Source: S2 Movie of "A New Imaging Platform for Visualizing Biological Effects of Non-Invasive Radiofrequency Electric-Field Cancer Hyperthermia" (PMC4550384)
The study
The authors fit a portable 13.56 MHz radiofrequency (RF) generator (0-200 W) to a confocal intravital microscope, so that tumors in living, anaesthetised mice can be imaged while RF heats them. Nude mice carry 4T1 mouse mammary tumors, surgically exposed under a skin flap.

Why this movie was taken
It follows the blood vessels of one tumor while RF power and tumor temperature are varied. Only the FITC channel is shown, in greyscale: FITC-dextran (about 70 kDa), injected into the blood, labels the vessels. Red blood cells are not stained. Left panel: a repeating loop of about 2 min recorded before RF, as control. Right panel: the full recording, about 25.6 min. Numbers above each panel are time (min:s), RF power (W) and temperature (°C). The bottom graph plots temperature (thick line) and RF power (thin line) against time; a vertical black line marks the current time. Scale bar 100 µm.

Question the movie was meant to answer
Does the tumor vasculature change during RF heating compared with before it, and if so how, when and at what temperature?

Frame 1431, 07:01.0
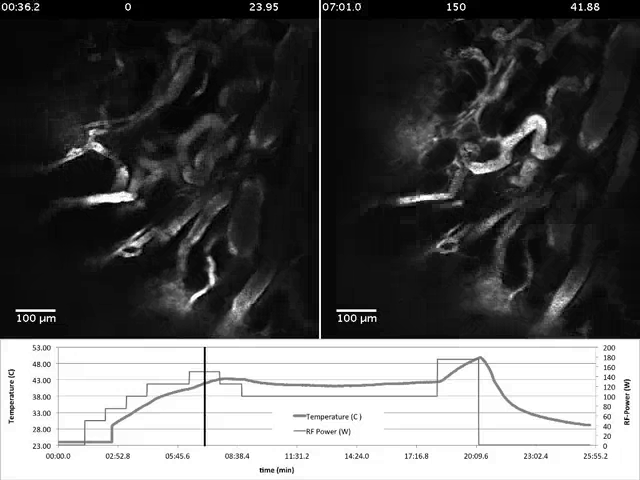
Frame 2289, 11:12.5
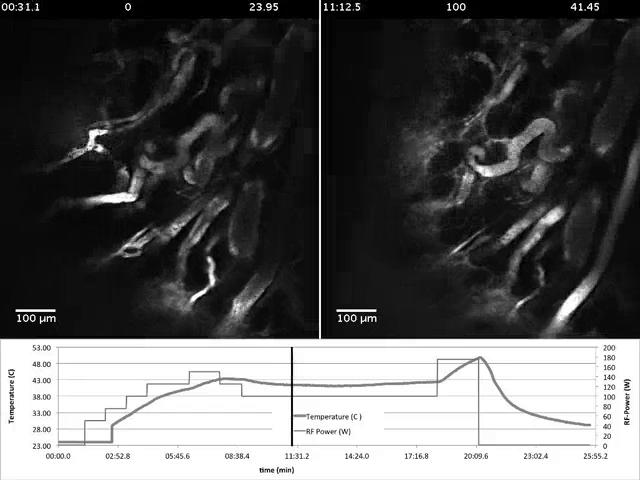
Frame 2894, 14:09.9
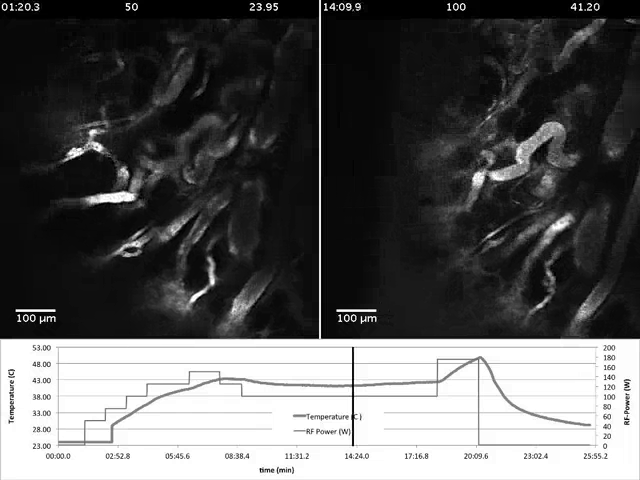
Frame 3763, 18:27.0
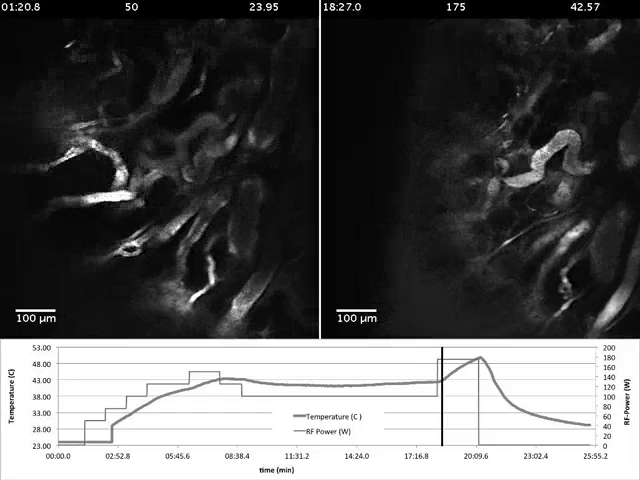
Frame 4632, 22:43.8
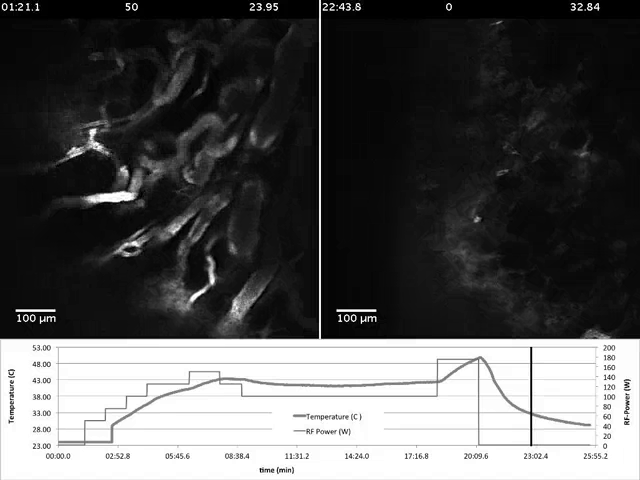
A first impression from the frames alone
Tumor temperature turns round and climbs for over four minutes at constant 100 W, possibly a thermal sign of failing perfusion. Seen: at a steady 100 W the reading falls from 42.40 °C (09:32.0) to 41.09 °C (13:11.7). It then rises without interruption through 41.31 (14:39.1), 41.78 (16:06.4) and 41.97 (16:48.9) to 42.17 °C (17:33.8), about 1.1 °C in total. After RF stops, cooling is much faster (49.28 to 40.66 °C in about 45 s), so slow settling at fixed power does not easily explain a late upturn. Known: blood flow carries heat away from heated tissue. Inference: heat removal may be falling, or the mouse's core temperature or the RF coupling may be rising. The left vessels and the limb beside the central vessel fade over part of the same period, although focal drift could cause that. The notes treat this phase as a simple hold, so the upturn could be a sign of perfusion change that does not depend on focus.

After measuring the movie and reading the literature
Heated tumor creeps warmer at constant radiofrequency power
In one tumor, with radiofrequency power held at 100 W, the thermometer fell for over four minutes and then rose about 1.2 °C in five; slow warming of the surroundings could produce much of this and a small loss of cooling by blood might add to it, but the recording cannot separate the two.

The tests that would decide the cause cannot be run on this material: there is no core temperature, reflected power, flow reading or dead-mouse hold. What can be established is the curve itself.

Blood carries heat out of a heated tumor, so a temperature that climbs at unchanged power could betray failing flow. The climb is real, in 1 of 1 hold in this movie. Decoding every on-screen number in the kept frames shows one unbroken 100 W period, 08:52 to 18:19, in which the tumor cools to 41.11 °C at 13:22 and then warms to about 42.35 °C. The mean slope, +0.267 ± 0.004 °C/min, is far above the 0.035 °C noise, though the climb is uneven.

The reader argued that slow settling cannot explain it, because cooling is fast. The fast part is right: the 125-to-100 W step settles with a time constant near 64 s. But a tumor sits on a mouse and a stage, which may warm slowly. A model with fast tissue, slow surroundings and constant perfusion, fitted only before the turn, already predicts a turn and about 0.5 of the 1.24 °C rise; fitted to the whole hold it yields about 0.94 °C. The turn alone is thus no proof of vascular failure.

The same model has faults: it rises too early, needs surroundings that lose almost no heat, and misses the 175 W peak by 1.6 °C. An 8% fall in heat loss near 880 s fits better, but neither version reaches the noise and both miss that peak. In related work from the group, body surface did not warm at 50 W. 

Other checks did not decide it. Heating per watt at 532 and 1099 s agrees in free-lag fits but rises in fixed windows, so stronger coupling is not excluded. The tissue slides about 50 µm during the rise, with unrelated rates. My lumen texture measure had no positive control. In the sibling tumor of S1, an approximately 530 s hold at 50 W shows no upturn, 0 of 1; it sat near 40.4 °C and may not have been hot enough.

The paper plots this curve in Fig 6E and describes a ten-minute hold, without remark on the upturn. That perfusion falls with stasis is an existing modelling assumption. I judge this a genuine, small and ambiguous thermal feature of one tumor: slow warming of the surroundings about 50%, failing perfusion about 22%, coupling or probe and surface effects the rest.

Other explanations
1. Falling heat removal by blood (about 22% as the larger share). For: an 8% drop in loss rate at 880 s fits better, 0.093 against 0.127 °C rms; apparent relaxation time goes from 64 ± 3 s after the 532 s step to 148 ± 7 s after the 1099 s step. Against: one extra parameter improves any such fit; the fit is still well above noise and misses the 175 W peak equally (48.03 against 49.62 °C); the second relaxation time comes at 43-49 °C, after the hold, and a drift in surroundings lengthens it too; 0 of 1 repeat. No usable flow measure exists here: lumen texture persistence was flat at about 0.6-0.8 with no positive control.
2. Rising RF coupling or absorbed power (about 15%). Immediate slope change per watt was 1.23e-3 °C/s/W at 532 s and 1.18-1.26e-3 at 1099 s in fits with a free lag (90 and 119 s windows), which argues against. Fixed windows gave 0.71-0.82e-3 and 0.98-1.03e-3, which argues for a rise. Not excluded.
3. Probe or tissue movement, drying, or a change in saline cooling (about 13%). For: the tissue shifts about 20 px (about 50 µm) from about 740 to 1080 s, together with the rise (level r = 0.95); the tumor was kept moist with saline; the rise is uneven. Against: two trends always correlate, and their rates do not (r = -0.09, permutation p = 0.63). When saline was applied is not recorded.
4. Misread display: excluded by the decoded digits. Probe drift is untested.

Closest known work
PMC6411438 (opened, passages read), nearest in mechanism: a model in which perfusion first rises, then falls to zero with accumulating vascular stasis. Same principle; computational, magnetic heating, no measured upturn.
PMC4550384 (opened): the source; same curve plotted, no comment on the upturn.
PMC4927593 (opened, passages read): same group, 4T1, constant 50 W for about 5 min; tumor warms while body surface temperature slightly falls. No upturn in the passages read.
PMC8534089 (opened, passages read): states that above 43 °C stasis and collapse can occur; core and spinal temperature rose slightly across successive heating runs in one mouse. No perfusion inference from a thermal log.
PMC7529885 and PMC4553952 (listed in a check, not opened): flow and heat sinks in ablation.
Left as new: only the measured size and timing of the upturn in this one tumor; its cause is not established.

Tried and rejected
Lumen texture persistence as a flow measure in the central vessel: rejected, static structure probably dominates, and few sharp frames remain after about 1035 s, so no positive control.
Tracking displacement against heating rate: no relation in rates.
S1 red-cell persistence: stays near 0.2 through about 2400 s and rises to about 0.3-0.4 late, so flow seems largely to persist and S1 cannot test what shutdown does to temperature; persistence near 0.9 at about 400 s may be a frozen stretch and was not checked.
Temperature rise per watt in S1, read by eye from Fig 5I (0.31, 0.30, 0.29, 0.30 °C/W at 50, 60, 70, 90 W, ± 0.006-0.01): roughly constant, which gives no sign of falling heat removal; weak, because not at steady state and with an assumed baseline.
Single-exponential cooling after RF off: poor fit.
Immediate slope per watt at earlier steps (198.7 and 259.3 s) was inconsistent (about -0.2 to 0.4e-3), so this measure is not reliable in general.

